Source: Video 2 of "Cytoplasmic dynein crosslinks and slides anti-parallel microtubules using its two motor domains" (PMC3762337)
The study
The authors use purified dynein and purified microtubules on glass, and also human cells, to ask how dynein acts on microtubule networks and which parts of the motor are needed.

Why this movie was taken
It tests a minimal yeast dynein (GST-Dyn1 331kDa), which keeps the motor domain, lacks the tail and associated subunits, and is paired into a dimer by a GST tag. There are no cells. Stabilised microtubules from pig brain tubulin, labelled red or green, were mixed in equal volumes with the motor to form bundles. Green microtubules also carry biotin, which fixes them to the streptavidin-coated coverslip; red ones are not attached this way. Yellow is red and green overlap. The motor is not shown in a colour of its own. Buffer with 1 mM ATP, the motor's fuel, was added for filming by TIRF microscopy. Single panel, 20 frames, 84 s in total (about 4 s per frame); no clock or scale bar in the frames.

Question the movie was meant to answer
With ATP present, do the red microtubules change position or shape relative to the green ones, and if so how?

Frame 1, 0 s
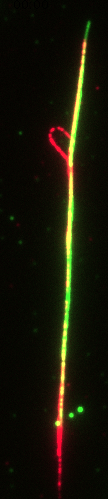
Two sets of stabilised microtubules lie crosslinked in one long bundle, and the only motor present is a minimal dynein dimer, unseen here. Each half of the dimer has an ATP-driven AAA+ ring and a stalk ending in a microtubule-binding domain, and dynein steps toward microtubule minus ends. In cells, dynein usually holds cargo by its tail. This construct has no tail, so to act between microtubules its two motor domains probably bind different filaments. With ATP, stepping could then slide an unanchored microtubule along a biotin-anchored one. If part of the free microtubule is held back, the same force should compress and bend it. The experiment asks whether two motor domains suffice for this.

The anchored and free microtubules overlap along most of the bundle. Free microtubules extend alone past one end, and a short anchored tip protrudes at the other. Toward that anchored tip, a free microtubule already bows out as a narrow loop, with both bases still in the bundle. Such a bend stores elastic energy, so the bundle must be holding it at both bases. Dynein may have buckled it before filming began, or it may have been trapped during bundling; one frame cannot tell. Gaps in the loop could be uneven labelling or segments lifted out of the TIRF field. Microtubule polarity is not marked.

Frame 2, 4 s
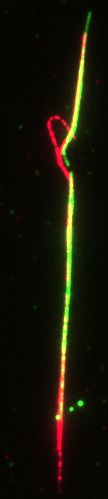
Microtubules of both kinds are now slipping lengthwise past one another, and the bundle buckles at the base of the loop. Within 3 s by the faint clock in the frames, the anchored microtubules on the loop's side shift outward along their own axis, so their bare tip lengthens, while the free microtubules overlapping them there stay put. Biotin evidently does not hold this stretch firmly, perhaps because its links to the glass are sparse. On the other side of the kink, free label shifts toward the loop while the anchored microtubules beneath it hold still. Relative sliding within an overlap is what dynein stepping between two filaments should produce, though release of stored elastic strain could contribute.

The free microtubules at the loop's base bow out as a thick strand, and the anchored end beside it swings sideways with them. The anchored label, thin here at 0 s, is now interrupted. The gap opens as the anchored microtubules on the loop's side slide away, so ends may have parted or a thin link broken, although segments lifted out of the TIRF field cannot be excluded. A free-microtubule segment also pokes across the bundle opposite the loop, possibly an end slipping past its neighbours.

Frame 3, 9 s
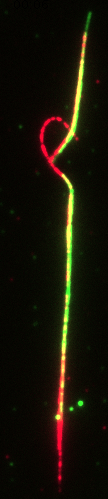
A free microtubule is sliding lengthwise out of the far bundle, and the length it feeds in makes the bundle buckle further. A gap in its label serves as a landmark: it moves toward the loop about three times as far as in the previous interval, while the anchored microtubules beneath it and the free microtubules deeper in the bundle stay still. The free microtubule's protruding segment beyond the loop advances much less. Length therefore enters the bend faster than it leaves, which is how pushing against a held region makes a filament buckle. Stabilised microtubules should not grow this fast, and growth at an end would not carry a label gap along. Dynein stepping on the anchored microtubules is the likely drive, although some stored strain may be released too.

The far bundle's near end has swung outward, so the shallow kink is now a sharp V with its point at the loop's lower base. The gap in the anchored label has widened as the two sides splay, favouring separated ends or a break, now bridged by free microtubules. The loop opens into a rounder arc. The segment poking across the bundle lines up with the loop's upper limb, so it is probably that microtubule's own end.

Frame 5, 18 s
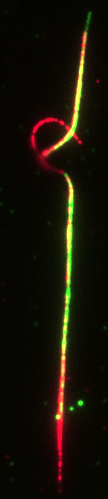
A free microtubule keeps sliding out of the far bundle through the kink, and the bundle is coming apart around it. Its label gap moves toward the loop at almost the same rate as before, past anchored microtubules that stay still. A second gap appears further back, between this moving filament and free label that does not move, so its trailing end may be coming into view. The loop and the bridge now read as one long filament, running from the far bundle around the arc and across the bundle near the anchored tip; at the V's point it probably only crosses or is weakly linked. Its protruding end lengthens early in the interval, then slows, advancing only about a fifth as far as the label in the far bundle. The surplus length goes into the widening arc, as expected if dynein pushes from the far-bundle side against resistance at the crossing.

The splayed bundle end keeps swinging outward and is separating from the bridge, which has turned faint and blurred. The bridge most likely lifted out of the TIRF field or moved during exposure, as expected for an unanchored filament buckling away from the glass; it need not have broken. The other microtubules in the straight regions barely move, so sliding is confined to one or a few filaments.

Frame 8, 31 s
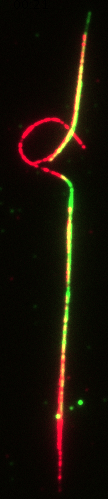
The loop microtubule's trailing end is now being drawn out of the far bundle. Just behind the kink, its overlap with the anchored microtubules shrinks steadily toward the loop, leaving a stretch of anchored label alone, while free microtubules deeper in the bundle stay still. Over the same interval (about 9 s by the frame clock), the trailing end travels several times as far as the protruding end, and the loop takes up the difference by widening. From protruding to trailing end, the filament's visible length is the same at the start and end of the interval. One intact microtubule is therefore sliding lengthwise while it buckles, probably driven by dyneins in the remaining far-bundle overlap; relaxation of a bend alone would not draw its trailing end along the track.

The bridge fades almost completely, then returns sharp along with the lower loop. It therefore probably lifted out of the TIRF field and settled back without breaking. Its base now forks toward both bundle ends, so a second free microtubule, lying along the splayed bundle, probably overlaps the loop filament there. The splayed bundle end also reverses, straightening back toward the bundle axis, probably by elastic recoil as its load eases.

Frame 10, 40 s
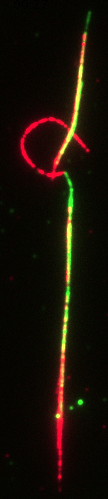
The loop microtubule has nearly slid off its anchored track. Within the first half of this interval (about 6 s in all by the frame clock), its trailing end loses the last visible overlap with the far bundle and now meets only the tip of the anchored microtubules, at a sharp angle. That tip has swung back toward the bundle axis. With overlap, dynein probably kept the two filaments aligned and bent together; the remaining contact, perhaps a few motors, acts more like a hinge. Afterwards the trailing piece shortens slightly and the loop's protruding end keeps creeping forward, as lengthwise sliding predicts.

The splayed bundle end also recoils quickly, then slows. It carries a second free microtubule, which extends past the anchored label and crosses the loop's base. This favours two filaments at the earlier fork. Free microtubules deeper in the far bundle stay put, so sliding is not uniform, perhaps because of differences in polarity or crosslinking.

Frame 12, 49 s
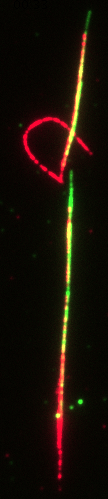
The loop microtubule has let go of the far bundle, and the strain it imposed there is released. Within the first half of this interval (about 6 s in all by the frame clock), its trailing end leaves the anchored tip, which springs straight along the bundle axis. That fast recoil, then stillness, shows the tip was elastically bent by a load passing through the last contact, probably a few dyneins.

The loop does not spring open, because it is still held where it crosses the splayed bundle and at the end of the second free microtubule. Its short overhang beyond that second contact disappears while its protruding end creeps forward, consistent with continued, slow sliding. Its lower limb straightens, turning the arc into a teardrop, as expected if the tip-to-tip contact is a hinge that resists little bending. The splayed bundle end, no longer bridged to the far side, keeps relaxing toward the axis.

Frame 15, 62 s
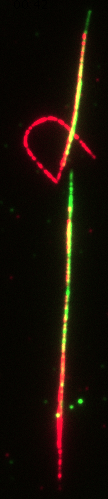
The loop microtubule, free of the far bundle, is still travelling lengthwise along its own curve. Gaps in its label serve as built-in landmarks: over this interval (about 9 s by the frame clock), they move up the lower limb, around the arc and out past the crossing. The protruding end advances by a similar distance and the filament's total length stays constant, so the whole filament shifts with little change in loop shape. Entry and exit now match, so the loop no longer grows. The pace is only about a sixth of that at which the filament left the far bundle, as expected if most of the earlier drive came from dyneins in that lost overlap; lower force from fewer motors is a guess.

The trailing end follows toward the loop, still joined to the tip of the second free microtubule. That tip swings sideways with it, passing the splayed bundle's axis and ending bent slightly beyond it, while the anchored label beside it barely moves. Elastic straightening should have stopped at the axis, so the tip is probably being pulled by the loop filament, with dyneins at the crossing the likely motors. The released far bundle stays still, consistent with its load being gone.

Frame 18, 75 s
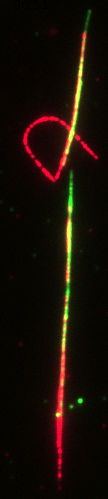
The loop microtubule keeps sliding along its own curve, but it is slower and uneven. Over about 9 s by the frame clock, its label landmarks still climb the lower limb and emerge past the crossing while the protruding end advances, at a little over half the previous pace. The movement comes as a step, a near pause in the middle of the interval, and a further step. The loop hardly changes shape, so this is still transport rather than release of its bend.

The second free microtubule's tip stays joined to the trailing end and swings further toward the loop, pausing when the sliding does. It now bends clearly past the line of the anchored microtubules beside it, further from its straight shape, so it is being pulled rather than pushing. This favours dyneins at the crossing as the source of force. The growing elastic load could slow the sliding, but a pause followed by renewed movement fits a changing number of engaged motors at least as well. The far bundle and its released anchored tip remain still, so motion is confined to the filaments still linked around the loop.

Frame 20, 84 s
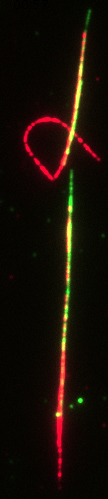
The loop microtubule speeds up again as it slides along its own curve. Over about 6 s by the frame clock, its label landmarks advance in both steps, more in the second; a fresh labelled piece emerges past the crossing, and the protruding end moves forward by a similar amount. The average pace is back to that before the pause, so the slowdown was temporary. The joined tip of the second free microtubule bends further toward the loop while the anchored tip beside it stays put. Sliding therefore recovers while the elastic load probably rises, so that load alone does not explain the earlier slowdown; a changing number of dyneins at the crossing, or a passing obstacle, is a better guess.

Over the whole movie, free microtubules buckled, looped, slid and pulled free of a partner, and anchored tips bent and recoiled. The quiet far bundle shows that overlap alone does not guarantee sliding. With no tail or associated subunits present, paired motor domains probably suffice to slide and bend microtubules, though this movie includes no ATP-free comparison.

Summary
Minimal dynein dimers probably bridge two microtubules with their two motor domains, so ATP-driven stepping slides one along the other; resistance to sliding makes filaments buckle. Times here follow the faint in-frame clock, which ends at 57 s, so the labels run about 1.5 times too long (label times in brackets).

At 0 s, a free microtubule already loops from the bundle. By 3 s (4 s), anchored microtubules beside the loop have slipped outward past static free ones, and their label parts at the kink. From the start to about 24 s (35 s), one free microtubule slides out of the far bundle; its label gap, then its trailing end, moves past still neighbours. It enters the bend several times faster than its protruding end leaves, so the bundle buckles into a V and the loop widens. By 30 s (44 s), contact is lost and the bent anchored tip springs straight. From then until 57 s (84 s), the loop microtubule slides along its own curve at roughly a sixth of the earlier pace, unevenly, bending a second free microtubule's tip. Its length stays constant. Most of the far bundle stays still throughout.

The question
Yes: free microtubules change both position and shape relative to anchored ones. One slides out of the far bundle and buckles into a loop (0–35 s labels), detaches (44 s), and slides lengthwise past the crossing (44–84 s). Anchored microtubules also slip, bend near the kink and recoil, so anchoring is incomplete.

The movie answers the descriptive question clearly for this bundle. It answers the cause only partly. Movement of label landmarks, with filament length conserved, favours motor-driven sliding over growth or elastic relaxation, and tail-less dynein is the only motor present. In the study's Video 4, the same motor carries a single free microtubule along an anchored one, which supports this. However, there is no ATP-free comparison, the motor is unseen and polarity is unmarked.

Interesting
1. The loop's trailing end stays joined to another free microtubule's tip at a sharp, hinge-like angle. They are almost certainly two filaments, because the trailing end was followed out of the far bundle and briefly overhung the contact. A few dyneins may hold the tips together, as may happen in Video 4, where a free microtubule swivels at the end of its track. Confidence in the persistent joint is high, in its nature low. Labelled dynein would test this.

2. One free microtubule slides out of the far bundle while its neighbours stay still despite long overlap, and its sliding slows as its own overlap is lost. Motors on parallel filaments may oppose each other, or crosslinking and anchoring may resist movement; fewer engaged motors could explain the slowing. Confidence in the motions is high, in the causes low. Polarity-marked microtubules, with dynein and biotin density varied, would test this.

3. Anchored label separates at the kink as the microtubules on the loop's side slide outward, and the tip released later recoils. Dynein force may have broken a thin link, or pre-existing ends may have been pulled apart. Recoil makes elastic loading likely (fairly confident); breakage is uncertain. Single, end-marked anchored microtubules filmed before and after ATP would test breakage, and calibrated bending shapes would estimate force.

